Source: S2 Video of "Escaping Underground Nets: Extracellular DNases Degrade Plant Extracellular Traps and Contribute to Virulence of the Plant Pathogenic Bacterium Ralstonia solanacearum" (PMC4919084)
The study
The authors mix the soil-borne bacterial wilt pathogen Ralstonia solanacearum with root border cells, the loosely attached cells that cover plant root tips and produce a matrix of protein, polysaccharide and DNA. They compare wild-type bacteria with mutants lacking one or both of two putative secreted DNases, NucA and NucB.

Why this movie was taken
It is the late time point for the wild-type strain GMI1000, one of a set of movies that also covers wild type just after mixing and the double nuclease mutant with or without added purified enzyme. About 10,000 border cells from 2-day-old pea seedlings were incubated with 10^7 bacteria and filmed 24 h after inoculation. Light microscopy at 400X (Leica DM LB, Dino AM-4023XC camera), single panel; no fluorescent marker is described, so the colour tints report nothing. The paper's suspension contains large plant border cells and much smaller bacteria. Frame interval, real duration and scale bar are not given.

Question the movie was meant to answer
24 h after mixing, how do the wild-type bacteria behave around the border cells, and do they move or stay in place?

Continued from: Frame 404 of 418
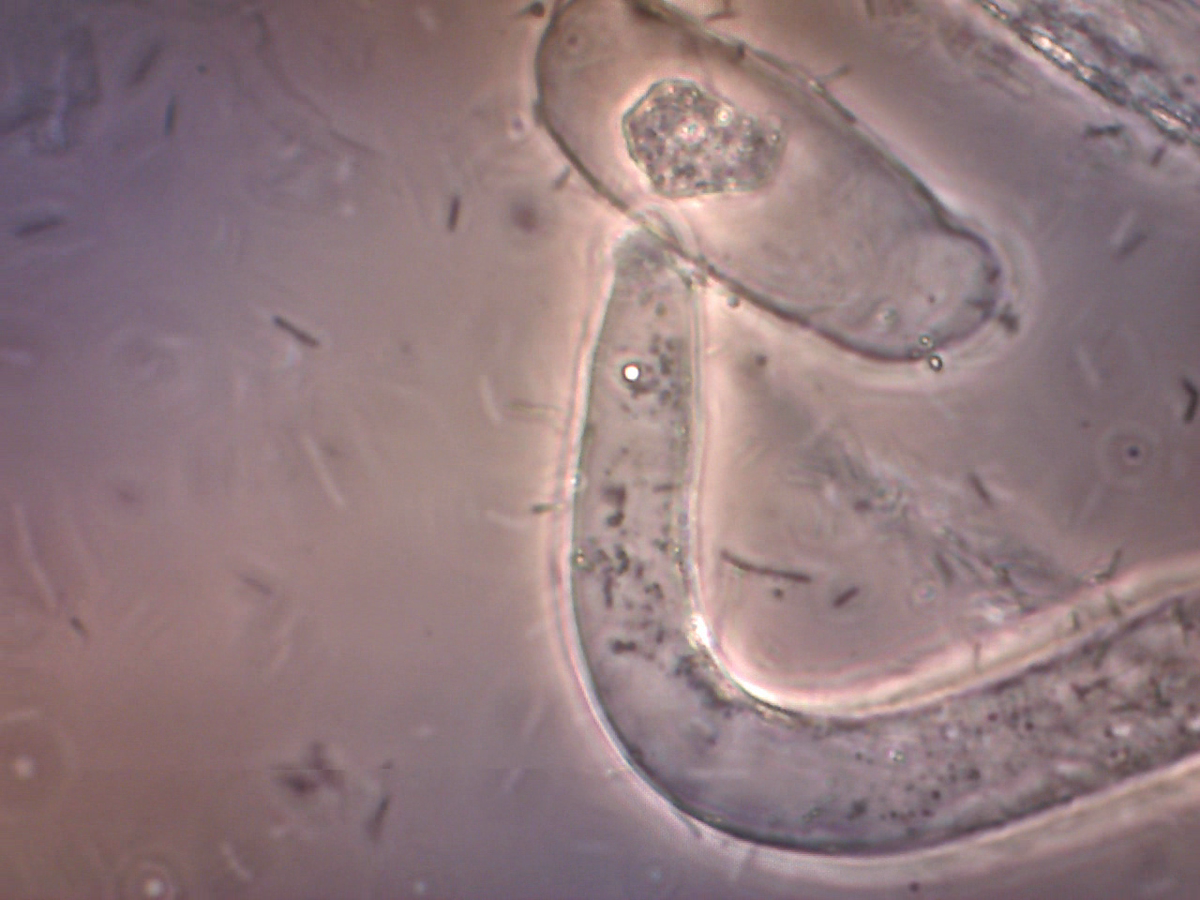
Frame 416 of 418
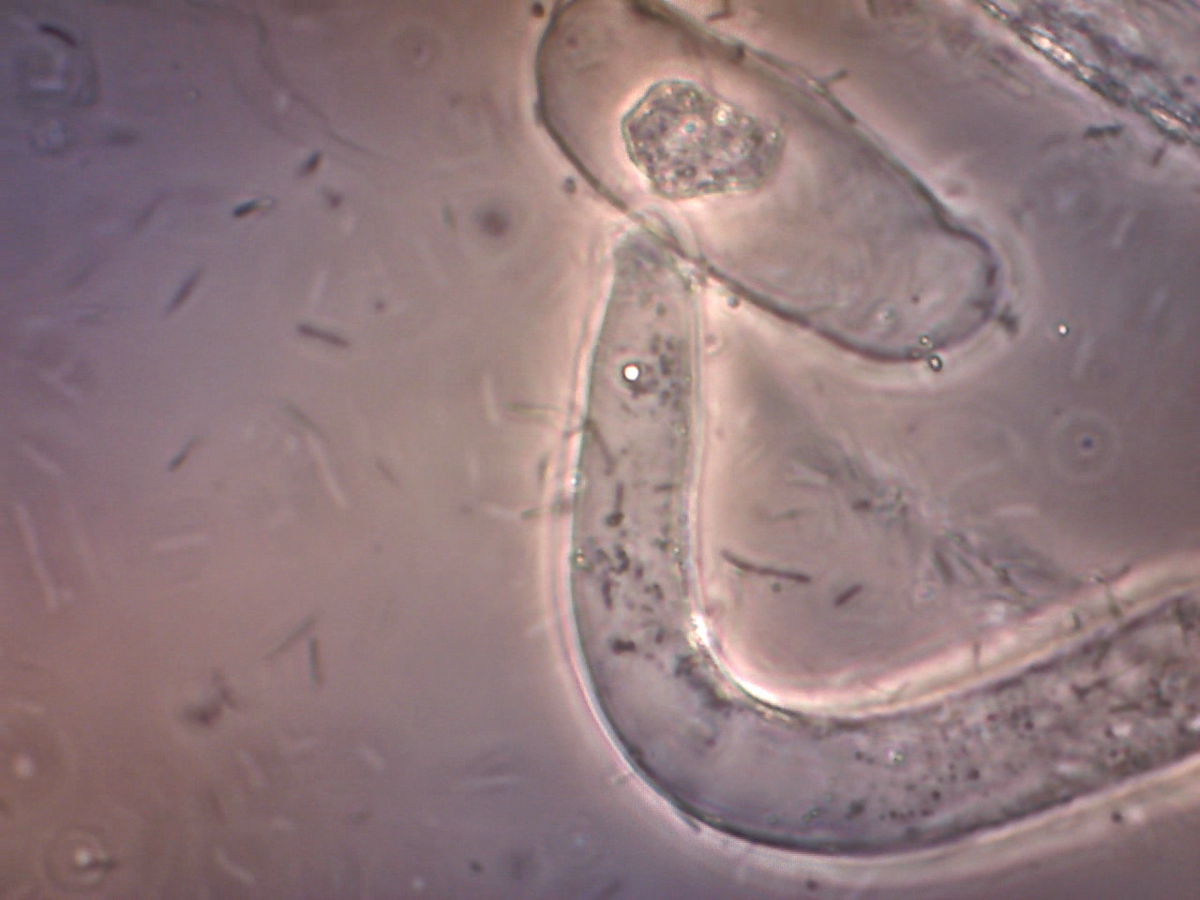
Fluid passing over or under the curved border cell carries loose material right across it, while bacteria anchored at single points stay. The dark smudge continues from midcell to the outer wall, uncovering a short rod that remains on or in the cell, fades in the bright edge of the wall and then reappears just outside it, beside the lower tethered rod. That path fits passage across the cell rather than contents. Below the bend, the clump drifts two to three rod lengths farther, staying loosely together, and tracer particles move the same way.

Beside the neighbour's left wall, a rod present from the start of this interval tilts through several angles and ends as a dot at almost the same spot, as expected of pivoting on a tether. It lies farther along the wall than the earlier visitor, so it is probably a different bacterium. The rod at the outer bend of the curved cell remains flat against the wall. The crook's joined pair and neighbour do not move.

One free-lying rod shifts about half its length against the drift, which suggests weak tethering or swimming. New rods appear at the curved cell's upper outer wall at the end, too late to show whether they adhere. The border cells do not change.

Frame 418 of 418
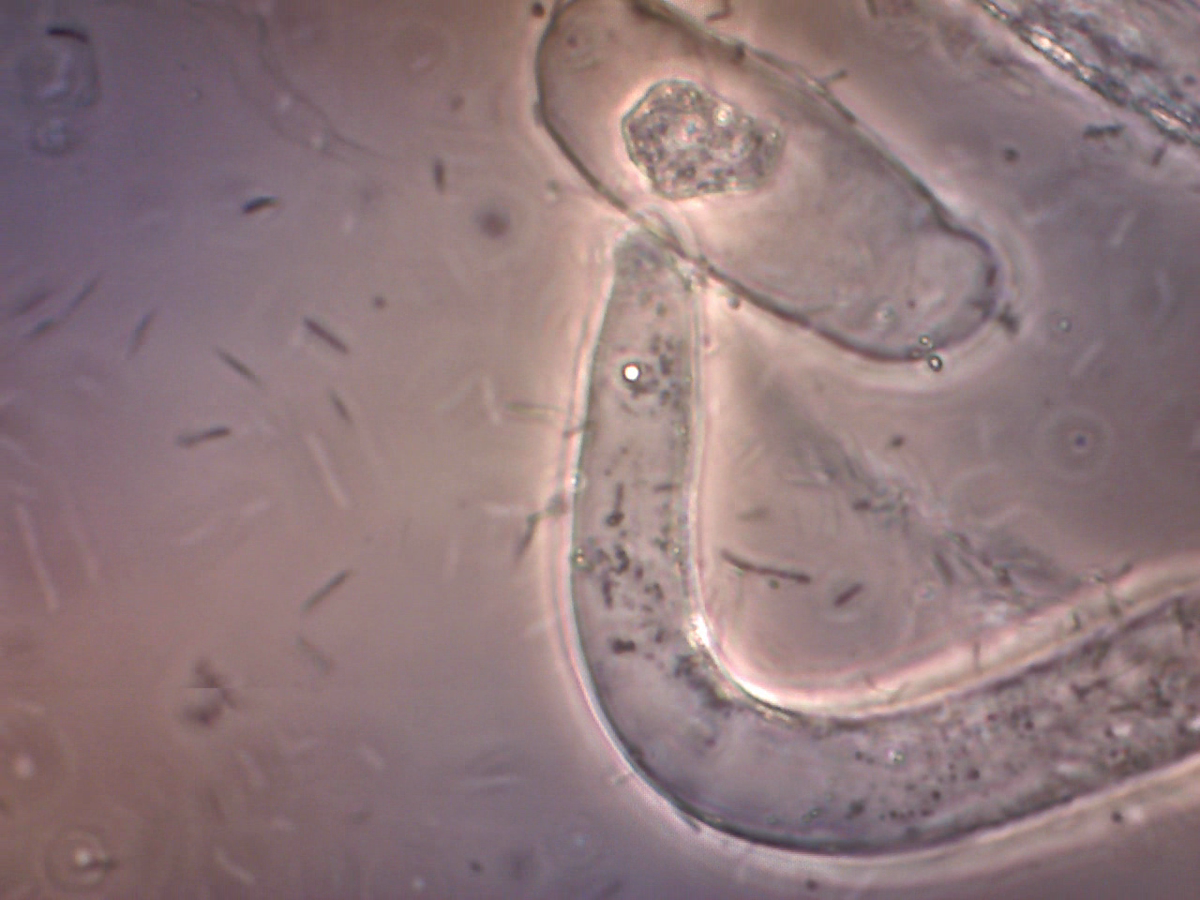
The two populations are still present in the last frames: free bacteria move almost at once while anchored ones stay. This interval holds only one new camera image. In it the ringed particle beyond the crook and the loose clump below the bend barely shift, yet several sharp rods beside the curved cell vanish and others appear at new angles. Fixed particles look equally sharp, so refocusing is not the cause. Given the straight runs seen earlier, swimming is the likely reason for much of this, with movement between depths adding to it.

One rod in the medium turns through a modest angle with its centre almost unmoved, so it may be briefly held. At the curved cell's lower outer-wall contact the tethered rod is still there, with the drifting smudge at its base, and a second rod now slants down from its free end, so another bacterium has probably met it. At the upper outer wall the long rod has gone, but a short one keeps its contact. The outer-bend rod stays flat against the wall, and the crook's joined pair and neighbour stay.

Thus at 24 h most wild-type cells are mobile and few are retained; this movie alone cannot show whether NucA and NucB are the cause.

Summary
Pea border cells secrete a matrix containing DNA that is thought to hold microbes away from the root tip; DNase I treatment of pea root tips abolishes trapping of certain fungi (PMC6401486). Wild-type *R. solanacearum* carries two putative secreted DNases that could cut it. Real time is not given. The 418 frames hold only about 220 different camera images, so times here are frames within a single view 24 h after mixing.

The suspension stayed near a steady state. Most bacteria in the medium were repeatedly exchanged, and many swam in straight runs (for example frames 94–100, 164–171, 209–231, 293–301), while slow, uneven flow carried particles and idle cells past (frames 295–341, 374–416). A minority stayed. A joined pair and a single rod in the crook of the curved cell remained throughout, the pair bending and straightening. Rods on the walls pivoted at their contacts; the one at the outer bend ended flat against the wall (frames 374–404). Retention could end: a rod held beside the granular band from the start left just after frame 207. The border cells kept their form, though granules jostled inside the neighbour's shrunken protoplast, which shifted very slightly within its wall.

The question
Most wild-type bacteria move freely around the border cells and are not immobilised in a sheath; a few stay in place. Much of the movement is swimming: over frames 209–231 one rod covered about a body length per camera image, in a straight line along its own axis and against the tracer drift. Others at frames 201–207, 293–301 and 305–322 did the same in different directions. Some rods only drift and turn, so movement has more than one cause.

The companion movies suggest what this one cannot show. Wild type soon after mixing has a cluster of rods fixed beside a border cell. The double mutant at 24 h has a halo of roughly a hundred rods that stay in place throughout, although free rods move around it. Mutant bacteria given NucA show no such halo. That supports DNase-dependent release, but each condition is a single field, and the matrix is never seen directly.

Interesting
1. Wall-bound rods swing around fixed points (frames 288–295, 366–392), suggesting attachment at one pole, and one later lies down along the wall. In other work both type IV pili and flagella promote adhesion of this species to tomato roots (PMC7056806). I am fairly confident of the polar contact; filming mutants lacking each would show which structure holds them.

2. The crook's joined pair flexes but stays put as material drifts by. It may be incompletely separated daughters held by residual matrix, glass or another adhesion. I am confident it is retained and unsure of the rest. Membrane and DNA stains, focal stacks, and adding DNase while filming would separate these.

3. Not all bacteria that lose contact with the border cells swim. One rod that came off the curved cell's wall just after frame 295 jittered and drifted slowly while neighbours ran past it. It could be an idle, damaged or non-flagellated cell. My confidence that it did not swim while followed is moderate; a flagellar stain and a viability stain would tell which.

